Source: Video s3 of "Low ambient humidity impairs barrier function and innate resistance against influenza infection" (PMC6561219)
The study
The authors house Mx1 congenic mice (C57BL/6 with a functional Mx1 allele) at different relative humidities and test how this affects airway defences and influenza disease. One assay measures mucociliary clearance, the transport of particles by beating cilia, in excised trachea.

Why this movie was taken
It is the dead-tissue control. Wild-type Mx1 tracheas were collected and imaged only after a delay (1 h in the figure legend, "a few hours" in the supplement); the test samples were imaged within 5 min. The trachea was cut open, cilia facing the coverslip, and covered with 0.2 µm crimson fluorescent beads in PBS. Confocal focus was about 1 µm above the tissue surface, at 100 frames per second. Bright spots are presumably beads. Coloured circles and lines appear to be particle-tracking overlays; their colours, and the red lines, are not explained. Single panel, 500 frames; playback timing and scale are not given.

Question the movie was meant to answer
How do beads move over the surface of a trachea imaged after this delay, and is there any shared direction or flow?

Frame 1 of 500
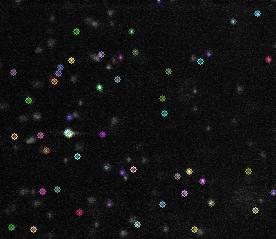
The mouse trachea is lined by an epithelium in which multiciliated cells stand among secretory cells. In a living airway, each multiciliated cell beats its many cilia with ATP-driven dynein motors. The cells share a planar orientation, and neighbouring cilia beat in metachronal waves, so their strokes add up to a flow that carries mucus and trapped particles, including virus, toward the larynx. Here PBS covers the opened surface, so the beads report mainly how cilia drive the fluid rather than how an intact mucus blanket moves.

This trachea was imaged late, as the dead-tissue control, so its cilia are expected to have stopped, since dynein cannot work without ATP. A delay alone does not guarantee that: in other work, mouse tracheas stored in phosphate-buffered saline kept their beat and flow for 2 h, whereas plain saline cut the flow within 1 h [PMC13564408]. How this one was stored is not stated. The test is what motion remains: Brownian jitter, passive drift of the fluid, or some residual beating.

The epithelium and cilia are unlabelled and unseen; only the 0.2 µm beads mark the fluid just above them. They lie scattered, some sharp and others blurred above or below the focal plane, with one much brighter spot that is probably a clump. No bead is lined up or streaked along a common axis, but a single short exposure cannot show whether they are moving. Whether the cilia are still, and whether any bead is free or stuck to the surface, has to come from later frames.

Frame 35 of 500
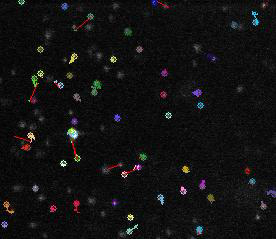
The fluid over this trachea shows no sign of being driven in one direction. Over about a third of a second at the stated 100 frames per second, the beads wander independently: trails that persist curl into small tangles, and neighbours end up displaced in different, even opposite, directions. Coordinated cilia would have carried nearby beads along together. This pattern fits Brownian motion, as expected if the cilia have stopped through ATP loss or death of the ciliated cells. Their stillness is inferred, though, and weak local beating could hide within the jitter.

Many beads sharpen, blur or vanish, so they are free in the PBS and probably diffusing through the thin focal plane. For 0.2 µm spheres in water, theory predicts about a micrometre of vertical wandering in this time. The bright clump shifts by most of its own radius, a little less than a typical single bead moves, as a larger free particle would. One faint bead near a lateral edge behaves differently: it stays exactly in place, so it is probably stuck to the tissue or to residual mucus, and it shows no sideways sliding or shaking of whatever holds it.

The few long straight segments appear abruptly and point in various directions; they are probably tracker links between different beads rather than bursts of transport.

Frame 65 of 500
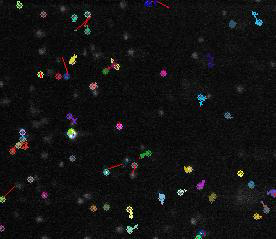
The fluid over this dead trachea still goes nowhere visible as a whole, and the longer record strengthens that reading. In living mouse trachea, cilia typically beat about 10 to 20 times a second, so the 0.3 s since the last note would span several strokes, whose net push should add up. Instead, beads followed throughout mostly thicken their tangles in place, and those that shift go different ways, neighbours included. A current anything like that of fresh trachea should by now be carrying them together, so the motion looks diffusive. A much slower drift could still hide beneath the random steps.

Many beads still leave or enter focus, while a few seem almost fixed. For most of these, including the bright clump, that may only be chance over so short a time. The faint bead near the lateral edge is the exception: it keeps the same spot to within a fraction of its width, so it is probably stuck to the surface, to residual mucus or to a motionless cilium.

New straight segments again appear in one step, some vanish soon after, and beads at their ends do not keep travelling, which supports tracking errors over transport.

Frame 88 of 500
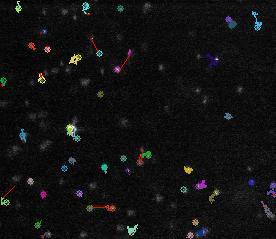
The fluid above this trachea still carries nothing along a common path. In the further 0.23 s, beads that stay in focus move up to a few bead widths, in different directions. One bead's trail lengthens fairly steadily, but others nearby mostly stay put or wander elsewhere. A random walk produces an occasional straight run by chance, whereas cilia-driven flow would carry neighbours along too.

The bright clump, almost still over the previous interval, now shifts by roughly its own radius, gradually over the second half of this one. Stop-and-go movement like this is what slow diffusion of a large aggregate gives, although loose holding by mucus or inactive cilia is not excluded. Beads near it do not follow the same course, so its shift is not evidence of a current.

Many beads are replaced as they pass through focus, which keeps the fluid looking freely diffusive. Silent cilia remain the likeliest explanation, though the cilia themselves are unseen.

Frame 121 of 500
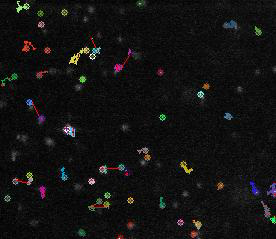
The fluid over this dead trachea is still not being carried anywhere, and the extra third of a second adds reversals as evidence. One bead wanders out to one side, turns back, then heads another way, while a close neighbour edges steadily in the opposite direction. Others drift several bead widths, but on different headings. A cilia-driven current would impose a common bias, and none is visible, so thermal diffusion remains the best account.

The bright clump creeps by more than half its radius, but now sideways, roughly at right angles to its last shift. Beads around it do not share that course. A slackening mucus tether would be expected to let it run on along one line, so slow diffusion fits better. The bead stuck near the lateral edge still holds its place while free ones come and go around it, so the surface under it is not sliding.

A new straight segment appears in one step, and a bead soon reappears at its starting end, supporting the view that the tracker joined two different beads.

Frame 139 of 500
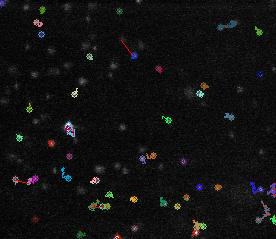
The fluid over this dead trachea still has no shared heading, and over a further 0.18 s the beads keep mixing. Two beads near the clump edge the same way, which taken alone could suggest a local current. But a bright bead lying beside one of them hardly moves before blurring out of focus, and another nearby goes the same way, then turns partly back. Elsewhere, beads that stay in focus step one or two widths toward opposite sides. Beating cilia should have moved such close neighbours together, so chance agreement within Brownian motion is the simpler reading.

The bright clump no longer keeps to its earlier course: its sideways creep wavers and it shifts slightly along another axis. That fits slow diffusion of a large or loosely held aggregate better than a steadily slackening tether.

Many tracked beads are replaced within this short interval, as expected of free particles crossing a thin focal plane. The mucus and PBS layer is therefore not gripping most of them.

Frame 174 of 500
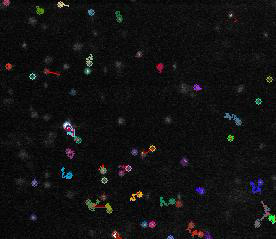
The fluid over this dead trachea still gains no heading over another 0.35 s. Three beads in the lower and lateral parts of the field end up displaced the same way, the closest thing yet to a shared bias. But their timing argues against a current: one moves early and then hovers, its neighbour makes most of its move mid-interval and then hovers, and only the third keeps drifting, while a bead close to it stays almost fixed. Coordinated ciliary strokes should push neighbours together and keep pushing. Elsewhere two beads shift at right angles to these three, so independent thermal steps remain the better explanation.

The bright clump creeps about half its radius roughly opposite to those three, while a bead beside it edges the other way. Slow diffusion or a loose mucus hold could still explain it. Another bead below it only thickens its tangle, which a random walk of this length often does, so local mucus contact need not be invoked.

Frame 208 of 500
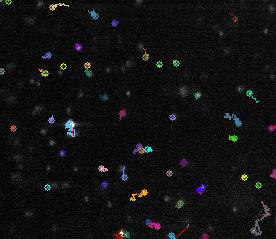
The fluid over this dead trachea, now about 2 s into the record, still moves nothing visibly as a body. In submerged mouse trachea from other work, cilia-driven flow runs at roughly 25 to 50 µm/s [PMC2654158, PMC13564408], which over 2 s should have swept beads well along a common path. Here two of the larger shifts, at the upper edge and toward one side, go roughly the same way but mostly early, then slow or hover. Meanwhile the bead nearest the first heads off differently, and beads lower down edge the opposite way. One lingers almost in place before stepping, as independent thermal motion would produce.

The bright clump reverses its last creep, drifting gradually back by over half its radius. This further weakens the slackening-tether idea and fits slow diffusion, free or loosely confined by mucus.

One new straight trail ends where a fainter bead already lay, so it is probably another tracker link. Silent cilia remain an inference; beads continue to swap through focus.

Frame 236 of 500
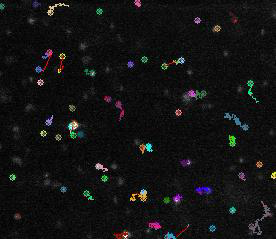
The fluid over this dead trachea still lacks a common drive, and the two beads that earlier shifted the same way now separate. The one at the upper edge stops its sideways run and turns downward, while the one at the side creeps gradually upward. Just below the latter, a neighbour steps away diagonally downward mid-interval and then hovers. A ciliary current should have kept pushing all three along related paths, so their earlier agreement was probably chance within Brownian motion.

Two nearly parallel straight trails appear together in one step on one side, which could be mistaken for a local stroke. At least one joins places where separate beads already lay, and the beads then hover, so exchanged tracker identities are likelier than transport.

The bright clump only wavers by a fraction of its radius, compatible with slow diffusion or loose confinement. Its track label changes repeatedly, so its overlay is not a reliable path.

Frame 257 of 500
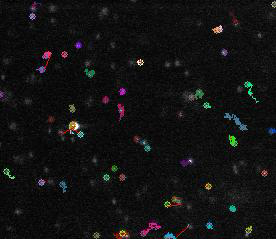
The fluid over this dead trachea still gains no common motion in another 0.21 s. In the lower field toward one side, three beads all edge upward, two of them also sideways, which could hint at a weak local current. But a bead right beside one of these creeps slowly the other way, and another, next to the clump, steps sideways away from them mid-interval and then hovers. Nearby cilia beating together should have moved such neighbours alike, so independent thermal steps remain the simpler reading.

The upper-edge bead now hovers until it is lost, and the bead at the opposite side stops creeping upward and shifts slightly sideways. Neither earlier run was sustained, as in a random walk.

The bright clump hardly moves until a late sideways shift of a fraction of its radius. The new straight segments fanning out from it lead to beads already beside it, so they are probably tracker links. Stillness of the cilia remains inferred.

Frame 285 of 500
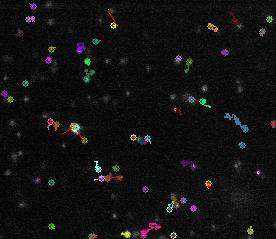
The fluid over this dead trachea remains undriven after another 0.28 s, and the clearest evidence is a trio of close beads below the clump. One moves steadily downward, the bead beneath it moves steadily sideways, and a third beside them only hovers. In the upper field, one bead edges downward while the bead just above it stays put, and a third nearby steps sideways and then loops back. Cilia beating in coordination would have given such close neighbours related paths, so independent Brownian steps still explain these best. The headings are sustained over only a few bead widths, as chance allows.

The bright clump hardly moves, which fits its greater size or loose holding by mucus.

Two new straight segments each appear in one step. One joins places where separate beads already lay, and the bead at the end of the other then stays there, so both are probably tracker links rather than transport.

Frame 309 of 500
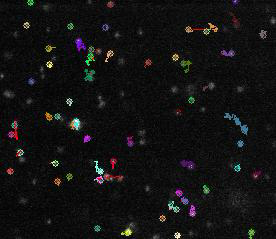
The fluid over this dead trachea still has no common drive after another 0.24 s, and the trio below the clump loses its earlier pattern. The bead that had only hovered now drifts upward, mostly in the second half, while the sideways mover wavers back and forth and its neighbour shifts only slightly. Their earlier runs were probably stretches of random walk.

The bright clump creeps upward by more than half its radius, and two beads beside it also end up higher. But the outer one moves early, hovers, then slips partly back, while a bead below the clump edges down before being lost. A ciliary current should have kept such neighbours in step, so chance agreement remains likelier.

At one side, a straight track runs back and forth, which could suggest residual ciliary strokes. Beads lie at both of its ends, so the tracker is probably switching between them. Weak local beating remains impossible to exclude.

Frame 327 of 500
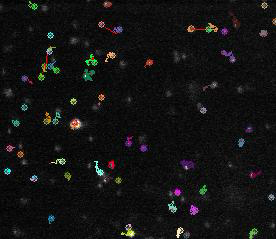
The fluid over this dead trachea stays undriven for another 0.18 s, and two close beads beside the clump show it well. One edges upward while its neighbour shifts downward. The neighbour then hovers, and the first drops below its starting level in a late step. A ciliary current should have moved such a pair together, so independent Brownian steps still fit better.

In the lower field toward one side, two beads shift the same way but do so early and then hover, while another nearby hardly moves. Across the tissue, a bead below the clump drifts roughly opposite to them. In the former trio, the bead that had risen slips partly back, so its climb was not sustained transport.

The bright clump barely moves, consistent with large size or loose holding. New straight segments appear in one step between separately visible beads, again probably tracker links. Ciliary stillness remains inferred.

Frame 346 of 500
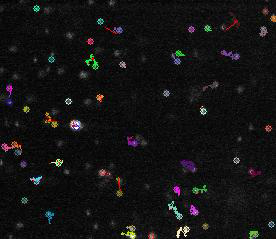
The fluid over this dead trachea stays undriven for another 0.19 s, and three close beads in the lower field show it. One moves sideways with small reversals, a second drifts the opposite way and downward, and a third below them only hovers. Coordinated ciliary strokes would have given them a related course, so independent Brownian steps still fit best.

Toward one side of the tissue, two beads edge the same way as the first, one irregularly and the other mostly before mid-interval, after which it hovers. A bead next to the first of these seems to jump along with it, but a bead was already visible at the landing point and another stays where the track left off, so the tracker probably swapped beads.

The link beside the clump likewise ends where a separate bead already lay. The clump itself barely shifts, consistent with large size or loose holding. Weak, uncoordinated beating cannot be excluded because the cilia are unseen.

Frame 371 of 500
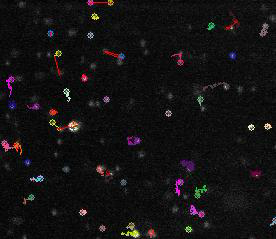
The fluid over this dead trachea remains undriven to the eye for another 0.25 s. At one lateral edge, a bead climbs gradually while the one just below it slips slightly down. Low in the field, one bead rises early then hovers, its neighbour makes a single diagonal downward step mid-interval, and a third only edges downward. Coordinated ciliary strokes should have kept such neighbours in step, so independent Brownian motion still fits best.

The most current-like path is a bead across the tissue that runs sideways for about half the interval, then stalls. The bead just ahead of it does not move, but that is the one stuck to the surface, so it says nothing about the fluid. A few other beads also end up displaced the same way, yet the average shift of all beads in that direction is only about a fifth of their random displacement. A chance run is therefore likelier than a local jet.

The bright clump creeps by a fraction of its radius, consistent with large size or loose holding. A new bent track beside it seems to show a bead leaving it, but faint beads already lay where each segment ends, so the tracker probably hopped between them. Ciliary stillness remains inferred.

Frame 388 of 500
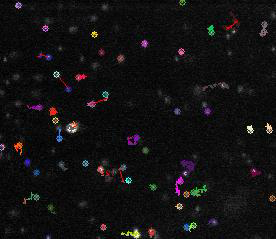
The fluid over this dead trachea shows no clear current for another 0.17 s, and two pairs of close beads show it. Toward one side, one bead steps sideways and drifts back while its neighbour hovers and then slips downward late. Low in the field, one bead drifts gradually up and sideways, but the bead almost touching it only wavers. Cilia beating as in fresh trachea should have moved each pair together, so independent Brownian steps still fit best.

Two beads farther apart make late sideways moves in opposite directions, and one in the upper field drops in a brief late step. Low on the bead-rich side, however, most of the beads that can be followed end slightly higher, by about half a typical random displacement. That could be chance in so short a time, or a slow creep of the fluid hidden beneath diffusion.

The bright clump barely shifts, consistent with large size or loose holding. New straight segments below and above it lead to spots where faint beads already lay; at one, a bead also remains at the starting end. These are probably tracker swaps, not residual ciliary strokes, though weak unseen beating cannot be excluded.

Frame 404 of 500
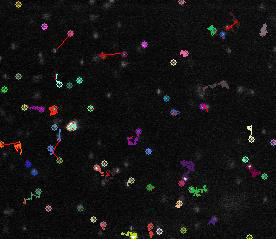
The fluid over this dead trachea stays undriven for another 0.16 s, although two beads in the upper field, toward one side, briefly drift the same way. Both move downward, one in small repeated steps and the other until it is lost midway. The bead lying between them only hovers until it also disappears, and a ciliary current passing both neighbours should have carried it too. Independent Brownian steps therefore still fit best.

At the opposite side, one bead sinks gradually while its neighbour moves mainly sideways before being lost. A third bead below them holds still, then climbs diagonally late, against the first.

The bright clump barely shifts, consistent with large size or loose holding. The new bent track below it might look like a fast stroke, but a separate bead already lay near its bend and one remains at its start, so the tracker probably swapped identities. The cilia are unseen, so weak uncoordinated beating remains possible.

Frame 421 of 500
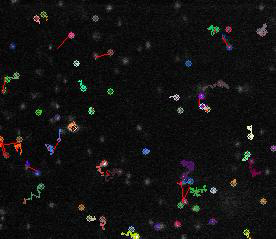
The fluid over this dead trachea stays undriven for another 0.17 s, with the best evidence from two close beads above the clump. One sinks fairly steadily while its neighbour edges slightly upward, then hovers until it leaves focus. Coordinated cilia should have moved the pair together, so independent Brownian steps still fit best.

At one lateral edge, three beads all end a little higher, but two make most of the shift early and the third rises late, unlike a sustained current. Beside the clump, one bead drifts out and partly back.

A bead near the clump that had hovered in a dense tangle blurs out of focus late on. It was therefore probably slowed or lingering by chance rather than permanently stuck in mucus. The clump itself barely shifts.

The new long segments in the upper and lower field end where separate beads already lay, so they are probably tracker swaps. Weak, uncoordinated beating of the unseen cilia remains possible.

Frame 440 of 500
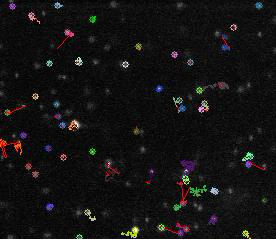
The fluid over this dead trachea stays undriven for another 0.19 s, and two close beads in the lower field, on the far side from the clump, move apart. One drifts down and outward, then slips partly back, while its neighbour edges the other way until it is lost. Nearby, a bead makes a diagonal downward move mid-interval as the one beside it hovers. Coordinated cilia should have carried such neighbours together, so independent Brownian steps still fit best.

In the upper field, one bead climbs for the first half, then drops back most of the way in a brief step. Another creeps sideways and then turns upward, while its close neighbour hovers until lost.

The bright clump barely shifts until a small late step, and the bead beside it moves away from it at the same time, so no local current carried both.

A long segment near the lateral edge appears in one step and its end then stays put, more like a tracker swap than a ciliary stroke. Weak unseen beating remains possible.

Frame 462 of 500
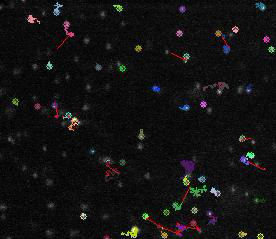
The fluid over this dead trachea stays undriven for another 0.22 s. In the upper field, one bead climbs gradually while its neighbour nearer the edge sinks over the same period. At the opposite lateral edge, a bead drifts sideways and upward, but the one beside it only hovers. Coordinated cilia should have moved each pair together, so independent Brownian steps still fit best.

The closest hint of a current is beside the bright clump, where two beads edge sideways the same way. However, one also drops before being lost while the other rises slightly, and a bead just above them barely moves. The clump itself creeps upward by more than half its radius, gradually over the interval, consistent with slow diffusion or loose holding.

New straight segments low in the field, in the upper field and near the clump link separately visible beads, so they are probably tracker swaps. Weak, uncoordinated beating of the unseen cilia remains possible.

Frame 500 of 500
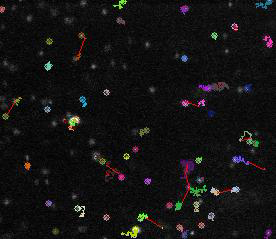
The dead trachea ends about 5 s of recording without moving its fluid in any direction plain to the eye. Over this last 0.38 s, a bead in the upper field hovers while its neighbour climbs diagonally, and across the tissue two beads drift sideways in opposite directions. Low on the bead-rich side, though, several of the longest paths lead upward, and about three in four beads there end higher. The bright clump wavers and ends where it began.

New straight segments at the lateral edge and in the upper field end where faint beads already lay, so they are probably tracker swaps.

Taken together, the beads behave like particles diffusing freely in almost still fluid: their mean squared displacement grows in proportion to time, and neighbours hardly share their steps. Averaging all tracks of the recording does uncover a slow common drift, strongest low on the bead-rich side. It is only about a tenth of the mean drift in the study's 10% humidity movie and about a thirtieth of that at 50%. The one stuck bead never moves, so sliding of the whole tissue is an unlikely cause; evaporation, convection or feeble residual beating are possible. Loss of coordinated beating, through lack of ATP or death of the ciliated cells, is the simplest cause of the lost transport, but the cilia stay unseen.

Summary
In a living trachea, multiciliated cells use ATP-driven dynein to beat their cilia. Aligned, coordinated strokes then carry mucus and trapped particles toward the larynx. In this delayed, dead trachea that transport is essentially absent for the whole recording, about 5 s at the stated frame rate. By 0.34 s (frame 35) the beads were wandering independently. By 1.2 s (frame 121) some had reversed, and between about 2.1 and 2.4 s (frames 208–236) two beads that had moved alike separated. Close neighbours kept diverging through 2.8 s (frame 285) and to the end. Mean squared displacement grew in proportion to time, and beads kept passing through focus, so nearly all were free in the PBS; one bead stayed fixed throughout. A bright aggregate crept irregularly and ended about one and a half of its own diameters from its start. Most long straight tracks appeared in one step between separate beads and were probably tracking errors. Brownian motion in almost undriven fluid explains this best. Stopped or uncoordinated cilia, through ATP loss or cell death, are the likely cause, but neither ATP nor cilia were seen.

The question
The beads jitter and wander, and no flow is visible to the eye. Frames 35–121 show tangled, reversing paths; 208–236 show an apparent agreement breaking down; 285–309 show a close trio moving differently and then losing that pattern; 440–500 show neighbours still diverging. Averaging about 1,200 tracks does show a very slow shared drift, about 0.016 pixels per frame, strongest in the lower part of the bead-rich side (about 0.04) and not clear elsewhere. The study's fresh tracheas, measured in a similar way, drift at about 0.16 pixels per frame (10% humidity) and 0.5 (50% humidity), with a similar random spread of the beads at 10%. If the beads diffuse as in water, a pixel is about 0.3 µm, so these are roughly 0.5, 5 and 15 µm/s. Transport has therefore fallen to about a tenth or less of the fresh values.

The movie answers only partly why transport stopped. Unseen cilia could still beat weakly without coordination. An hour's delay alone need not stop them: mouse trachea stored in phosphate-buffered saline kept its flow for 2 h, while plain saline reduced it within 1 h [PMC13564408], and the storage here is not stated.

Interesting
1. The slow drift is confined mostly to one part of the field. Convection, evaporation or feeble residual beating could cause it. I am fairly sure that it exists, unsure of the cause. Recording the same beads on glass without tissue, and imaging labelled cilia, would separate these.

2. One bead near a lateral edge never moves in 5 s, beyond localisation error. It is probably stuck to the surface or to residual mucus, and it argues against the tissue sliding. Most other beads, including one that stayed in focus for over 2 s before being lost around frame 421, are about as mobile as a single population of free beads. Washing or a mucolytic would test what holds the fixed one.

3. The bright aggregate moved slowly and reversed (frame 208), yet shifted overall. Over short times it diffuses about half as readily as single beads, as a free particle of roughly twice the diameter would, so no tether is needed, though loose holding is not excluded. Its net upward shift agrees with the slow drift but could be chance. Longer tracking would show whether its displacement plateaus.

4. Beads are commoner toward one side, about 62 against 44 detected per frame in the two halves. Almost still fluid may preserve uneven loading, or the tissue surface may be tilted, giving a different fluid depth. Confidence is low to moderate on the cause. Z-stacks with a membrane and cilia label would distinguish these.

